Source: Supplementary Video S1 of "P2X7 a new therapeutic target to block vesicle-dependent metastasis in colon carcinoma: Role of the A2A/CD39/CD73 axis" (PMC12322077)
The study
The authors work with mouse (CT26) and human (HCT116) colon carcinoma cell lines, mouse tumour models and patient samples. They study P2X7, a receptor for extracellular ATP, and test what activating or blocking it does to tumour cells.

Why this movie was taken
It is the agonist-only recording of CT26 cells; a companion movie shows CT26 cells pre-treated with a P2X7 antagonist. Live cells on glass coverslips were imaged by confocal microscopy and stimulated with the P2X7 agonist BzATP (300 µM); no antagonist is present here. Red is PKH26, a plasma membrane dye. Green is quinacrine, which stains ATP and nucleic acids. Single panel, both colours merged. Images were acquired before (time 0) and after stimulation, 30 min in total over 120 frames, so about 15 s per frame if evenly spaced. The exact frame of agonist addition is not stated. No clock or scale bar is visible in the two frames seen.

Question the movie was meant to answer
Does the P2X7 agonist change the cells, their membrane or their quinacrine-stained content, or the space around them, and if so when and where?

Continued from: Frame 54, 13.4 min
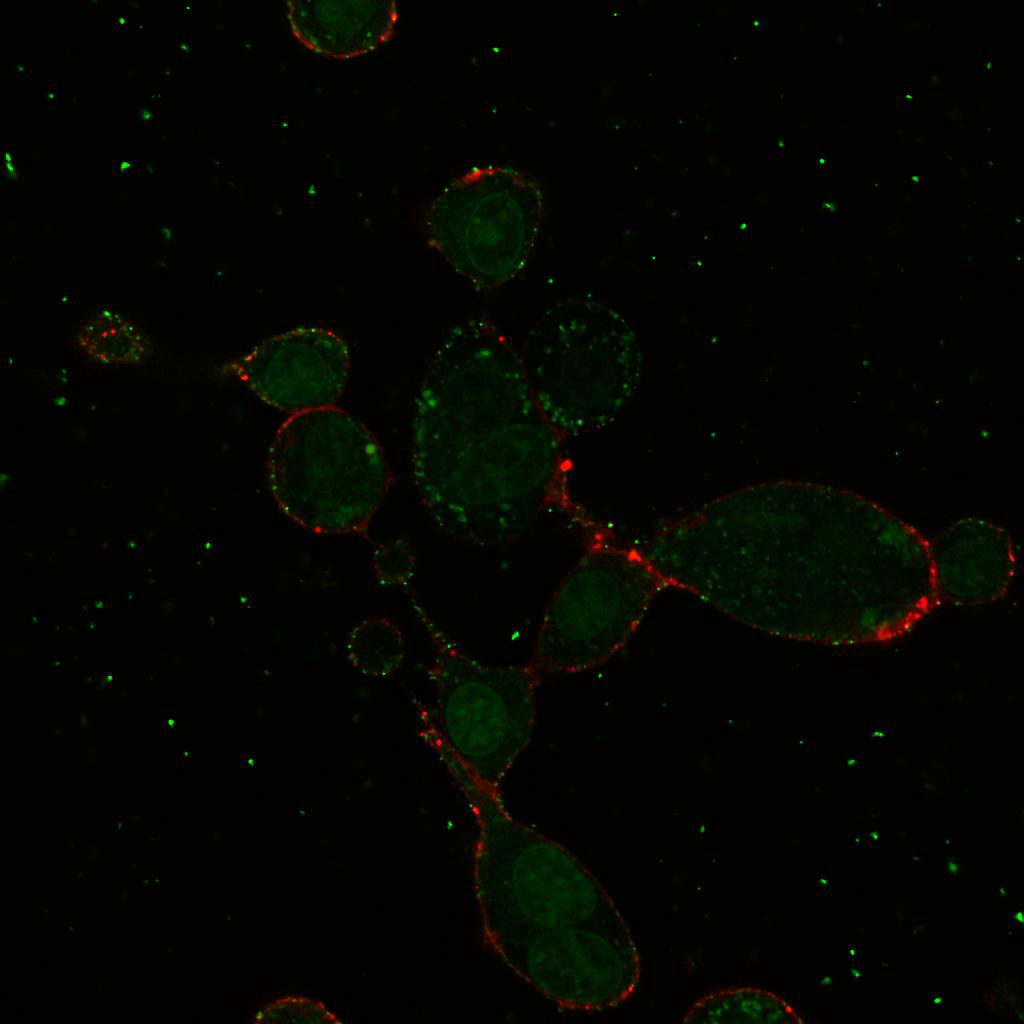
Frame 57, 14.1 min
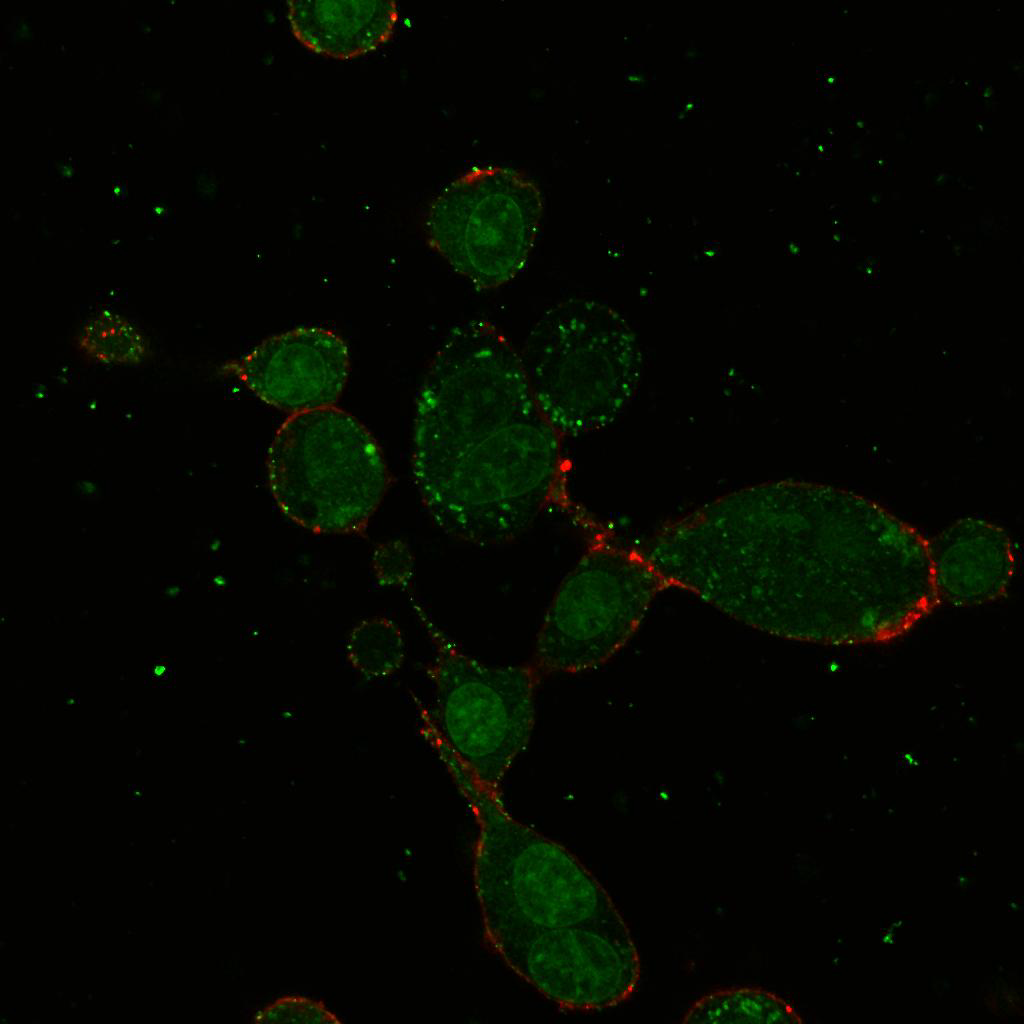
The CT26 cells rapidly regain quinacrine fluorescence. Over about 45 s it rises stepwise in nuclei and cytoplasm across the cluster, strongly in the binucleate, triangular and uppermost cells, and the large cell's cytoplasm brightens too. PKH26 margins and nuclear outlines barely change, so my earlier focus-shift explanation looks unlikely, and chromatin condensation alone cannot explain a rise that includes the cytoplasm.

Puncta in the central mass, its round neighbour and the large cell stay put and look as bright or brighter. This argues against vesicles emptying their dye into the cytosol or outside. Probably dye is re-entering from the medium, perhaps as particles dissolve or free dye rises; altered dye binding or pH could also raise its fluorescence, and a detection change in the quinacrine channel cannot be excluded. Specks outside look somewhat sparser, but their turnover makes this weak evidence.

The cells neither swell nor visibly bleb, so any P2X7 activity still leaves their architecture intact.

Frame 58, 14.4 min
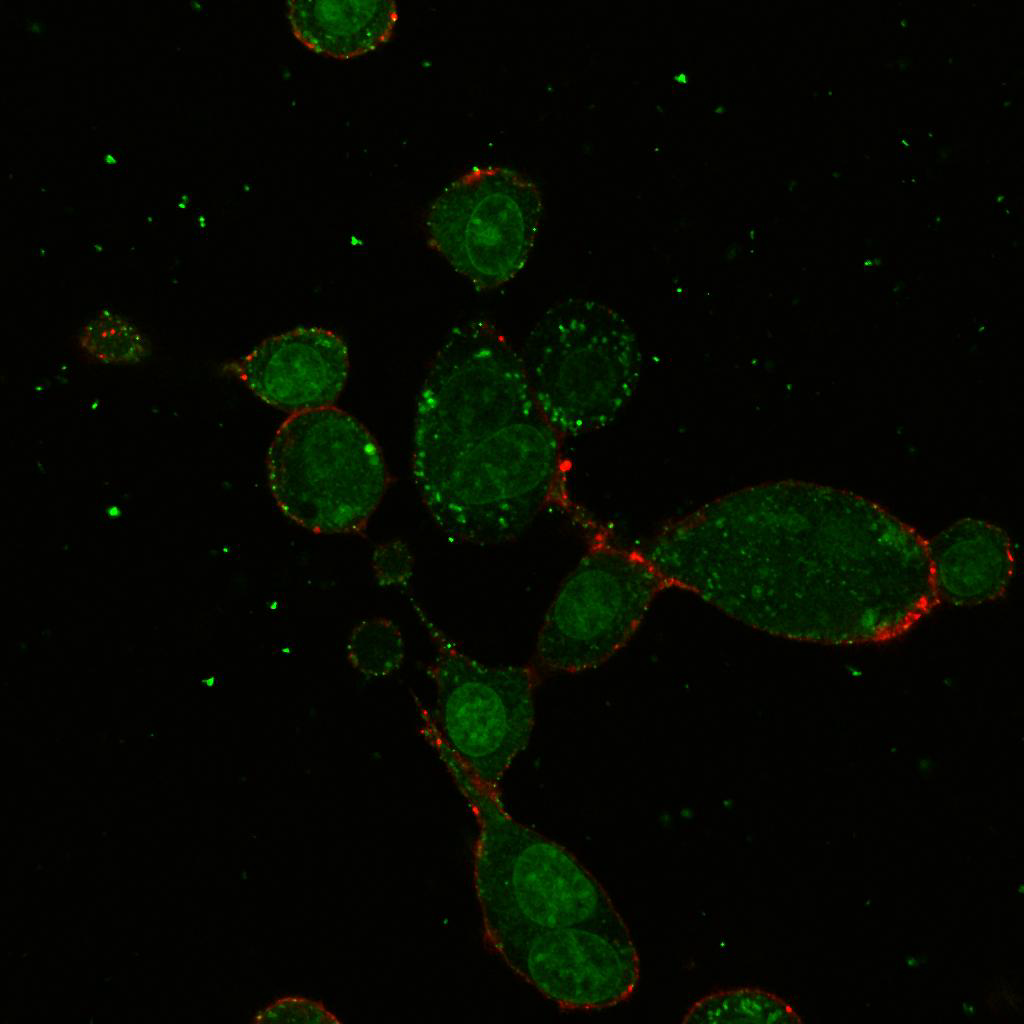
The CT26 cells keep regaining quinacrine at full pace: in this single 15 s step, nuclei and cytoplasm brighten by about 15% across the cluster, well beyond frame-to-frame variation. The round cell and its upper neighbour gain in both compartments, as do the triangular and binucleate cells; the central mass rises too, but from a lower level. This is consistent with continuing dye re-entry or altered dye binding. Particles outside do not brighten in parallel, so a change in detection is less likely.

Puncta in the central mass and the round cell's bright vesicle keep their positions and do not weaken, so acidic stores are not visibly discharging. A small dark pocket in the round cell's cytoplasm excludes quinacrine. It is probably a vacuole, but it was already there 15 s earlier and has not clearly enlarged, so it is not evidence of a new P2X7 response.

Free particles have almost all changed position, while specks along the bridge stay put, again separating drifting from attached material. One bright speck now sits at the central mass's lower margin; it probably landed there, although release cannot be excluded. PKH26 outlines show no swelling or new blebs.

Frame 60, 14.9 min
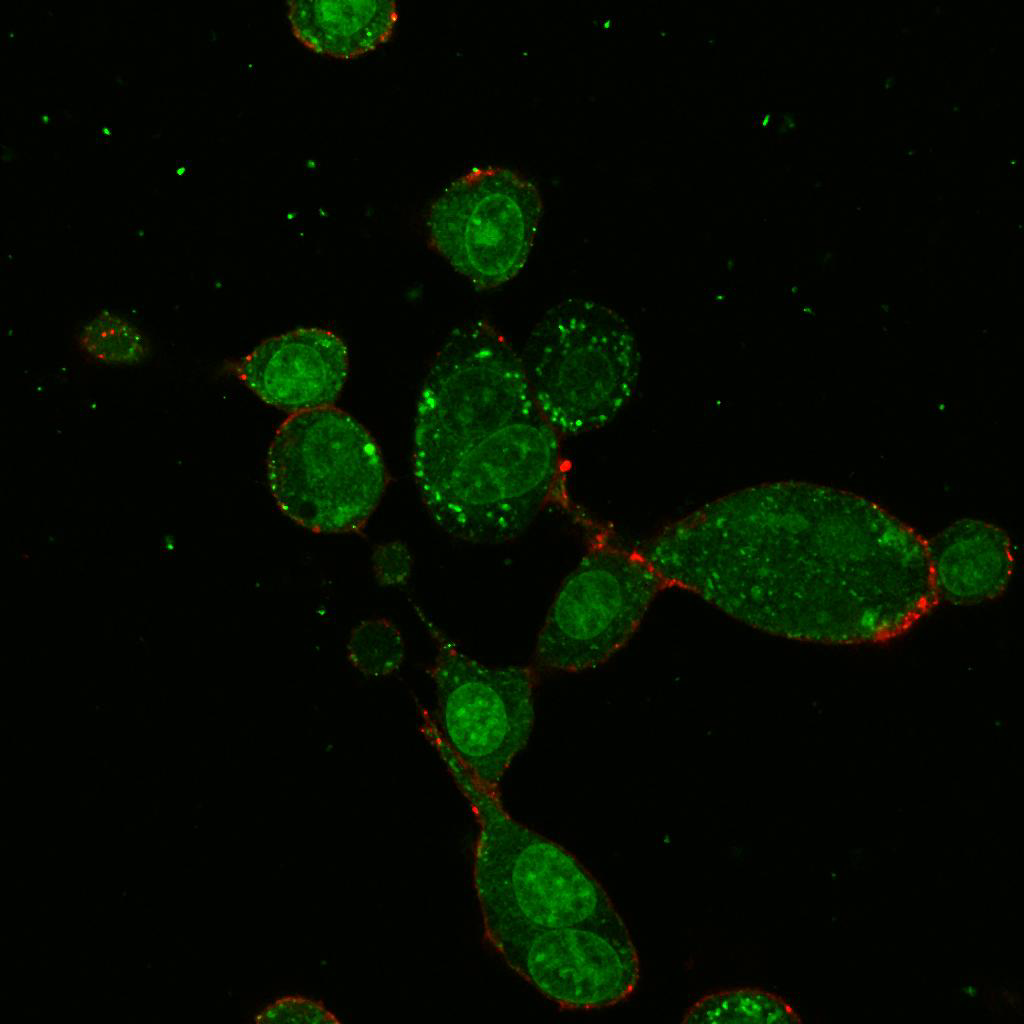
The CT26 cells take up or retain still more quinacrine: nuclei and cytoplasm brighten across the cluster in two similar steps of about a fifth to a quarter each, and by 14.9 min the typical cell is back at its level before the specks appeared. The large cell, the binucleate cell and the round pair all gain; the central mass lags at about half its former stain. Specks on the bridge meanwhile weaken, and free particles fall by a third without brightening. A simple rise in detector sensitivity should have brightened these too, so it no longer fits. The opposite trends fit particles dissolving and freeing dye that re-enters cells and binds nucleic acids, but P2X7-dependent changes in membrane permeability or dye binding remain possible.

Vesicular puncta in the central mass and its neighbour stay in place and become brighter, so acidic stores are refilling or at least not emptying. The speck at the central mass's lower margin is gone by 14.6 min, so it was a passing or loosely held particle. The round cell's dark pocket stands out more as surrounding cytoplasm brightens, without clear growth. PKH26 margins show no swelling or new blebs.

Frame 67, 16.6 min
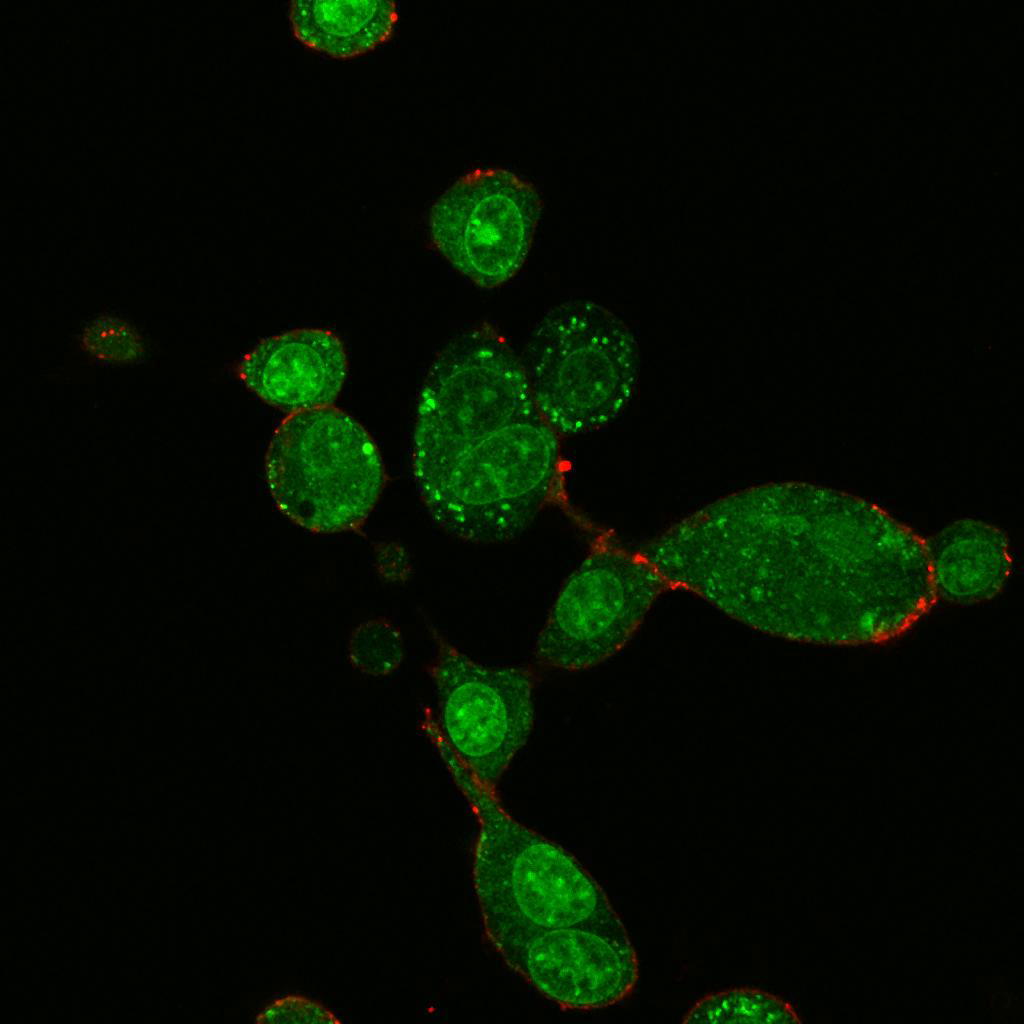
The medium around the CT26 cells clears of quinacrine particles while the cells keep the dye they have regained and go beyond their earlier level. Free specks become sparse by 15.4 min and are almost absent from 16.1 min. Specks held on the cell margins and the thin bridge fade too, so settling or drift alone is unlikely. The particles probably dissolve, perhaps as BzATP is diluted or broken down by surface ectonucleotidases, though that cause is a guess. The bridge is now hard to see largely because it has lost its specks, so breakage is not established.

Nuclear stain rises by about a fifth, mostly before 15.9 min, then nearly levels off just as the particles disappear. Several cells, including the uppermost, triangular and binucleate cells, end about 30-45% brighter than before the dip and the round cell about twice as bright, while the central mass and spindle-shaped cell have not fully recovered. Dye has thus been redistributed between cells rather than simply restored, though changing focus contributes. The timing supports freed dye re-entering and binding nucleic acids, but does not prove it. Vesicular puncta stay bright in the central mass and its neighbour, arguing against mass discharge. PKH26 margins remain continuous, the round cell's dark pocket has not enlarged, and no swelling or new blebs show sustained P2X7-driven damage.

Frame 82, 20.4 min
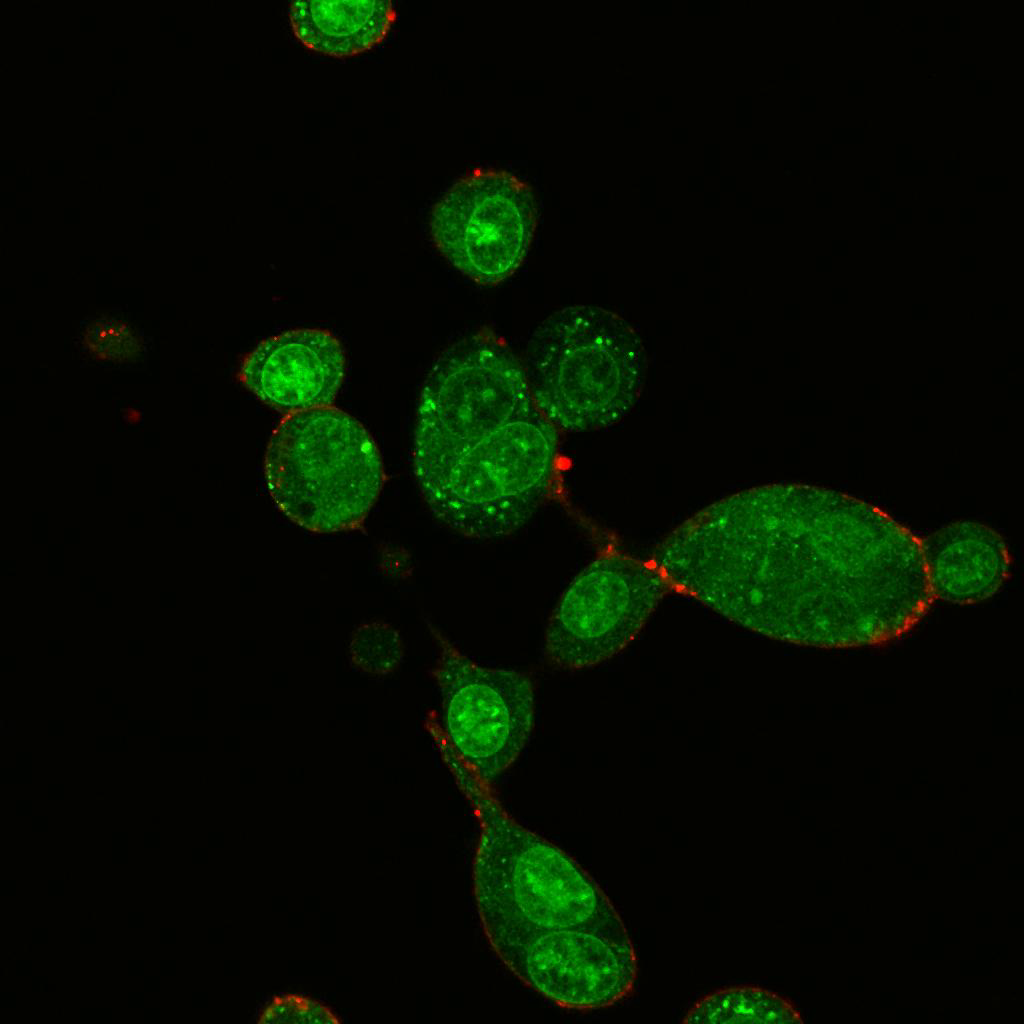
The CT26 cells settle into a slow phase: they keep the quinacrine they regained, the medium stays clear, and the particles do not re-form. Nuclear stain is almost flat in the cells that recovered early, but still rises by about a quarter in the lower nucleus of the central mass and more in the large cell's interior, consistent with the slower cells nearing equilibrium, or coming into focus.

The junction between the spindle-shaped cell and the large cell remodels gradually. The spindle-shaped cell edges toward its neighbour while PKH26-rich membrane gathers into fewer, thicker spots there, probably through contact tightening or membrane folding. A similar bright PKH26 segment thickens along the large cell's margin near its far end. These spots do not detach, so shedding is not shown.

In the cell beside the central mass, peripheral puncta weaken as its profile widens slightly, whereas the central mass keeps most of its own. Local vesicle loss or movement is possible, but a nuclear outline emerges in the large cell while the small round profiles fade, so a focal shift could contribute. Isolated PKH26 particles come and go in the medium, probably as drifting debris. No sustained P2X7-type blebbing or lysis is visible.

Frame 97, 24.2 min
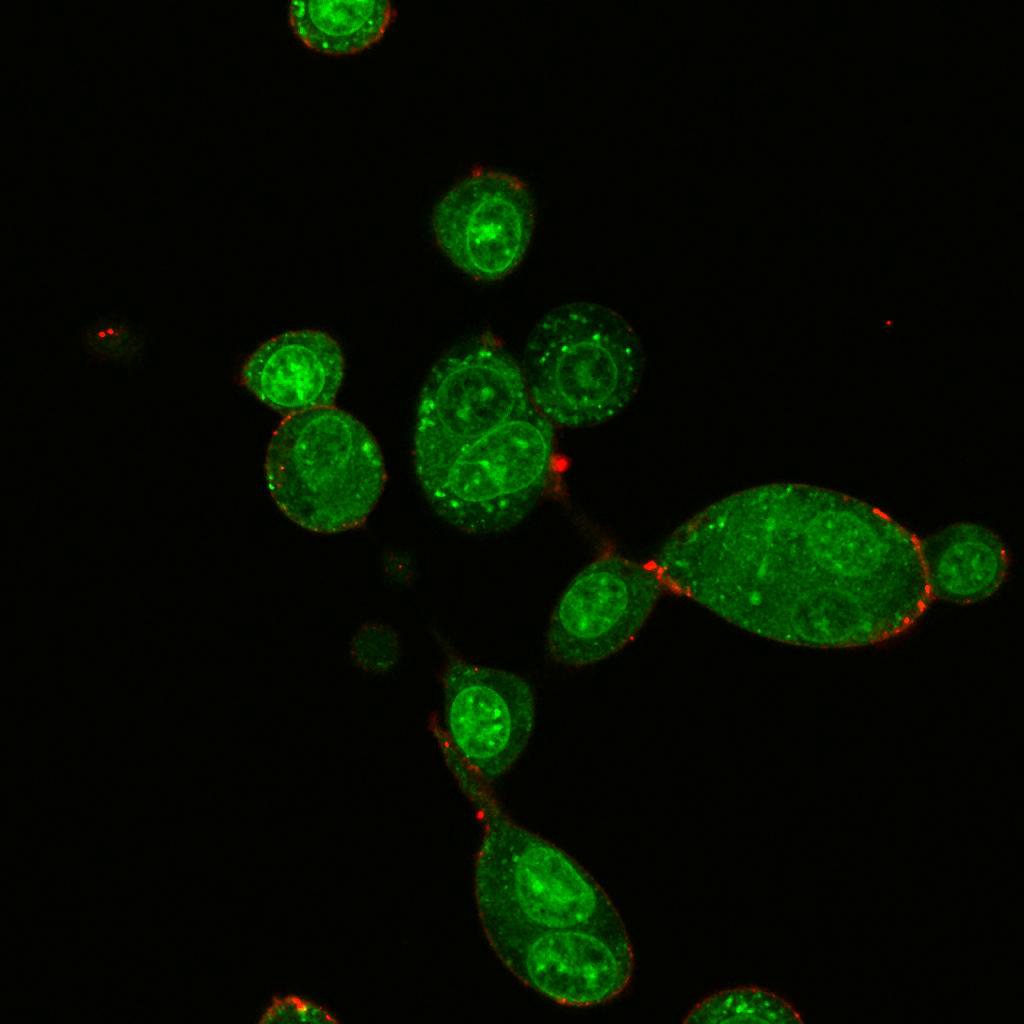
The CT26 cells remain intact and keep their quinacrine, and what changes is mainly which part of each cell lies in the optical section. The large cell now reveals two nuclear outlines, so it is probably binucleate. The round cell's nuclear rim sharpens while its dark pocket fades to a trace. Over the same minutes the bridge from the central mass, the triangular cell's process and the small round profiles fade gradually. Such opposite changes across separate cells fit a slow focus drift, probably away from thin structures near the glass, better than process retraction, though slight cell rounding could add to it.

Puncta persist in the central mass and its neighbour, so the neighbour's earlier apparent thinning was probably also focal rather than vesicle loss. PKH26-rich spots at the spindle-shaped cell's junction partly merge but stay attached. Nearly 20 minutes after the probable BzATP addition, no sustained swelling, blebbing or lysis is visible; this does not exclude P2X7 currents or Ca²⁺ signals, which neither dye reports.

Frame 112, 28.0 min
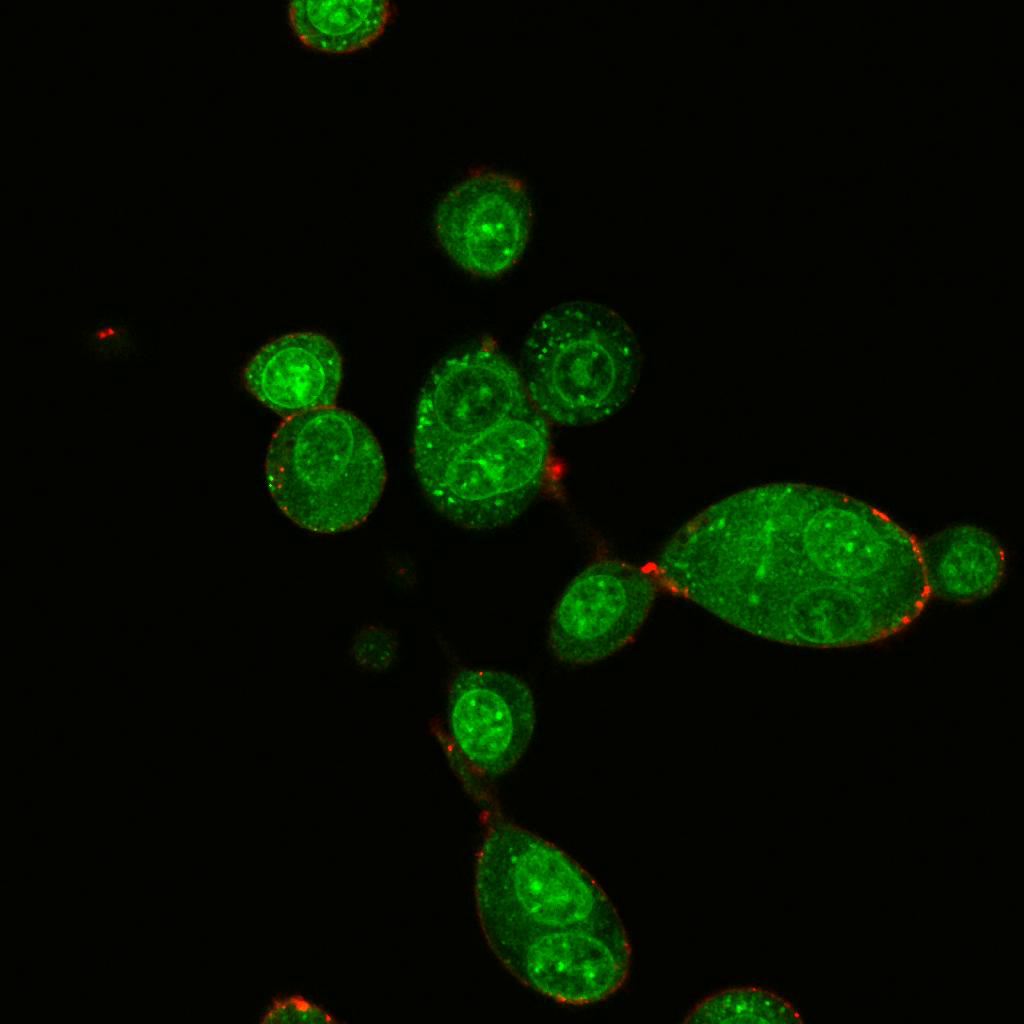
The CT26 cells stay intact and nearly stationary late in the recording, with no P2X7-type swelling, new blebbing or lysis. Nuclear quinacrine has levelled off, consistent with dye near equilibrium, and no particles return to the medium.

The large cell's two nuclear envelopes sharpen gradually, strengthening the case that it is binucleate. Meanwhile the central mass's bridge and the triangular cell's process keep fading, and that cell's pointed end looks blunter. The spindle-shaped cell also narrows slightly at its junction. Continuing focus drift explains most of this, though slight retraction and rounding may contribute.

The round cell's bright vesicle is no longer distinct, and puncta along the central mass's lower side look weaker. Local vesicle movement or discharge is possible, but the central mass's lateral puncta and its neighbour's remain, and no quinacrine appears outside, so general exocytosis is not supported. PKH26-rich membrane stays attached at the spindle-shaped cell's junction and the large cell's far end, without visible shedding.

